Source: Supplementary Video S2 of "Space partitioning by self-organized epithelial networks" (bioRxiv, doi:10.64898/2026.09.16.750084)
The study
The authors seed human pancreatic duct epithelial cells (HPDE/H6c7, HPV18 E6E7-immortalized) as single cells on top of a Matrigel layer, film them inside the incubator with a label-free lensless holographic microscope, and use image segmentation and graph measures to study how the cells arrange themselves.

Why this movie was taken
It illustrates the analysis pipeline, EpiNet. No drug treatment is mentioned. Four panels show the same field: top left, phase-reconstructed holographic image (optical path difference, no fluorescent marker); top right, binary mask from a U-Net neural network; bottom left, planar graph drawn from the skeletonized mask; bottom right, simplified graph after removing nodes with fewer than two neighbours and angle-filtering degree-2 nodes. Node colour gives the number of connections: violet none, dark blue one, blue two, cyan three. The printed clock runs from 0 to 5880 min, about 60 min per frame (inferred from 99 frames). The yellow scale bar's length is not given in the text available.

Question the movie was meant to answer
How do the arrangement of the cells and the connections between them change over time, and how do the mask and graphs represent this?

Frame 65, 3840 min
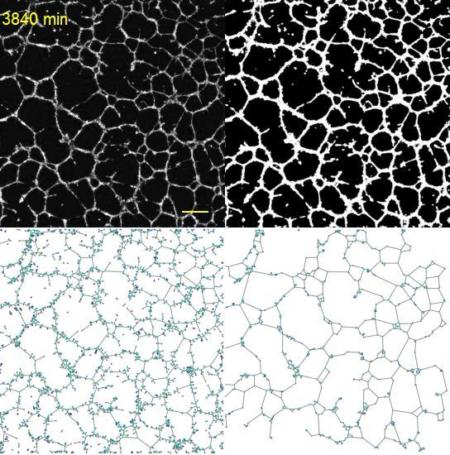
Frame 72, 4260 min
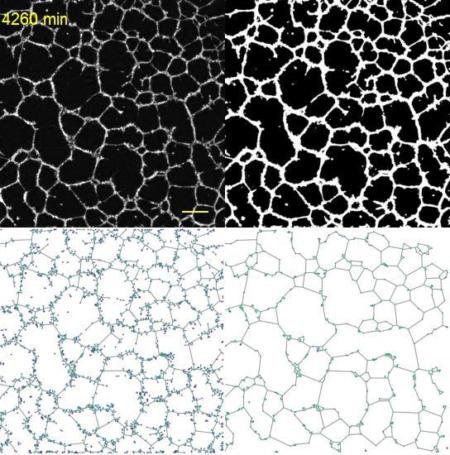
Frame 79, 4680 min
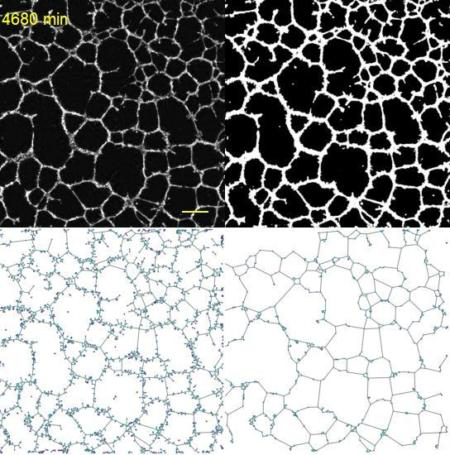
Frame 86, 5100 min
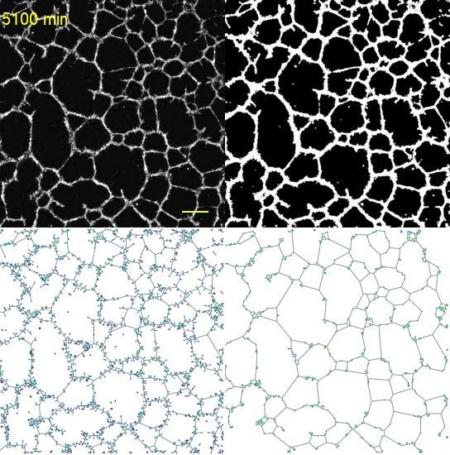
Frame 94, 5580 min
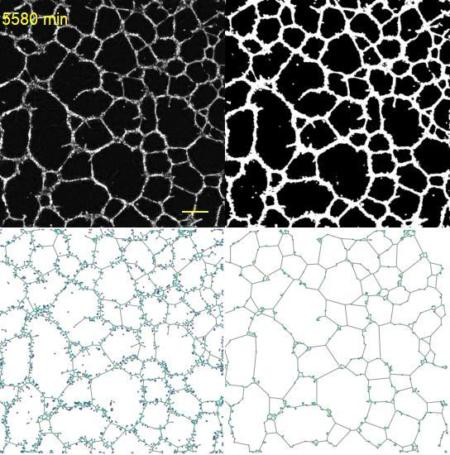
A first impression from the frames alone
A division is made, lost and remade along a different path. Seen: an arm makes contact at about 3900 min, the wall stays thin and beaded, it parts by 5160 min, and a new arm divides the same space by 5760 min. Inference: contact alone does not stabilize a wall. Enough cells may have to move in before tension breaks it, so wall survival could depend on early recruitment. Rebuilding of the division suggests that this space or its surviving junction favours sprouting, though one case could be chance.

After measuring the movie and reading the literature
One dividing wall is lost, then replaced
In one hole of a net of pancreatic duct cells, a new dividing strand broke and rejoined, thickened, then came away at one end, and an arm already sticking out at its other end later divided the hole again along a new path.

What cannot be tested here comes first: there is no measure of force, no laser cut and no cell label, so why this wall let go is inference, and it is one wall.

Human pancreatic duct cells on Matrigel form a net of multicellular cords. In one large hole an arm from the right-hand junction reached the opposite cable at 3900-3960 min. The division was gone by 5100-5160 min, and a second arm from the same junction closed the hole at 5760 min along a different path. The picture was stable, with no repeated frames. The reader's sequence is therefore real.

Two details differ. First, the wall opened and closed several times before its final loss. Video S6 shows the same wall every 20 min, and its mask opens during three main intervals. At 4320 min the raw image shows two stubs with background between them; other gaps may be strands too faint for the mask. Second, the wall was not thin when it failed. Its mean signal was highest at 4980-5040 min, and at 5040 one point near the lower foot had weakened. A spur already projected from the upper junction at 4980 min and became the replacement.

The best reading is detachment at the foot under tension, with division resumed by the existing spur. Active migration is a serious rival. Reuse of the same material is not supported: summed signal held at 91% an hour or two after the peak but 72% at 5160 min.

Evidence for the reader's recruitment idea is mixed. Among 70 new walls, the 31 lost within six hours began weaker than 31 survivors (AUC about 0.7), but the effect is borderline when each site counts once, and weak walls escape the mask more easily. Thickening before loss is not a rule either: the weakest tenth rose in only 3 of 10 longer-lived lost walls. Mask re-closure is frequent, also under blebbistatin and Y27632, but much of it is flicker.

The paper says new edges regress or stabilise. It marks this very arm as a stabilised split, in a clip that stops before the loss. Figures 2, 3 and 6 do not show the loss; Figures 1, 4, 5, S1 and S2 were not opened. Merging of lacunae is known in endothelial nets. What remains new is one example of a 'stabilised' wall that was later lost and replaced, a caution about how long such walls are watched.

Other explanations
1. Active migration: cells crawl up to the junction and out along the arm, with no recoil. For: spur precedes loss; signal at the junction grows. Against: nothing decisive at 60 min. 22%.

2. Early-recruitment threshold (the reader's). For: 31 lost v 31 surviving walls differ in starting signal. Against: this wall's mean signal peaked before loss; the population result is borderline per site and confounded by the mask. As cause of this loss: 10%.

3. Mask or reconstruction dropout, wall never lost. For: 24 of 34 losses followed 1-2 frames of closure, and 16 of 30 re-closures followed a single missing frame; weakest-point signal was already low in earlier gaps. Against: at 5160-5700 the raw image has no strand and the arm ends in a free tip. For the final loss 3%; likely for some earlier gaps.

4. Death or clearance of a cell at the foot: no debris seen, single cells not resolved. 5%.

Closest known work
Nearest: the source preprint 10.64898/2026.09.16.750084 (opened). Same: the very arm, classed as a stabilised split. Left as new: its later loss and replacement, one event.

PMC12074657 (opened, passages read): HUVEC on Matrigel, 15-min time lapse. Same: lacunae merge and close more often than new ones form; thin stretched cells are misread as breaks in segmentation. Differs: endothelial, 24 h, net loss of lacunae; no single wall followed through loss and remaking in the passages read.

Not opened, listing only: PMC6327038 (cell forces reorganise matrix in endothelial network assembly) and PMC8115695 (back-and-forth cell motion and tension in mammary organoid branches).

Five searches returned nothing closer.

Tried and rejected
- Reuse of the wall's material: 91% at 5100 but 72% at 5160, then growth to 7506; dropped as a claim. The wall box also gained signal partly because the wall drifted into it, so thickening rests on a check and the images.
- Thickening before loss as a rule: weakest tenth rose in only 3 of 10 longer-lived lost walls; dropped.
- Re-closure rate (30 of 34) as proof that a space favours sprouting: 21 of 30 came within three frames and many are flicker; dropped.
- Line measurement for frames 96-99 missed the curved wall; a check gives its weakest point as 81, 82, 55 at frames 97-99.
- Seed-based hole areas unreliable after frame 82.
- First population script failed; rerun in checks.
- S6 tracker found no rupture in the upper control although the ROI test shows openings; edge-touching holes are excluded.
- S8 field not matched to S2.

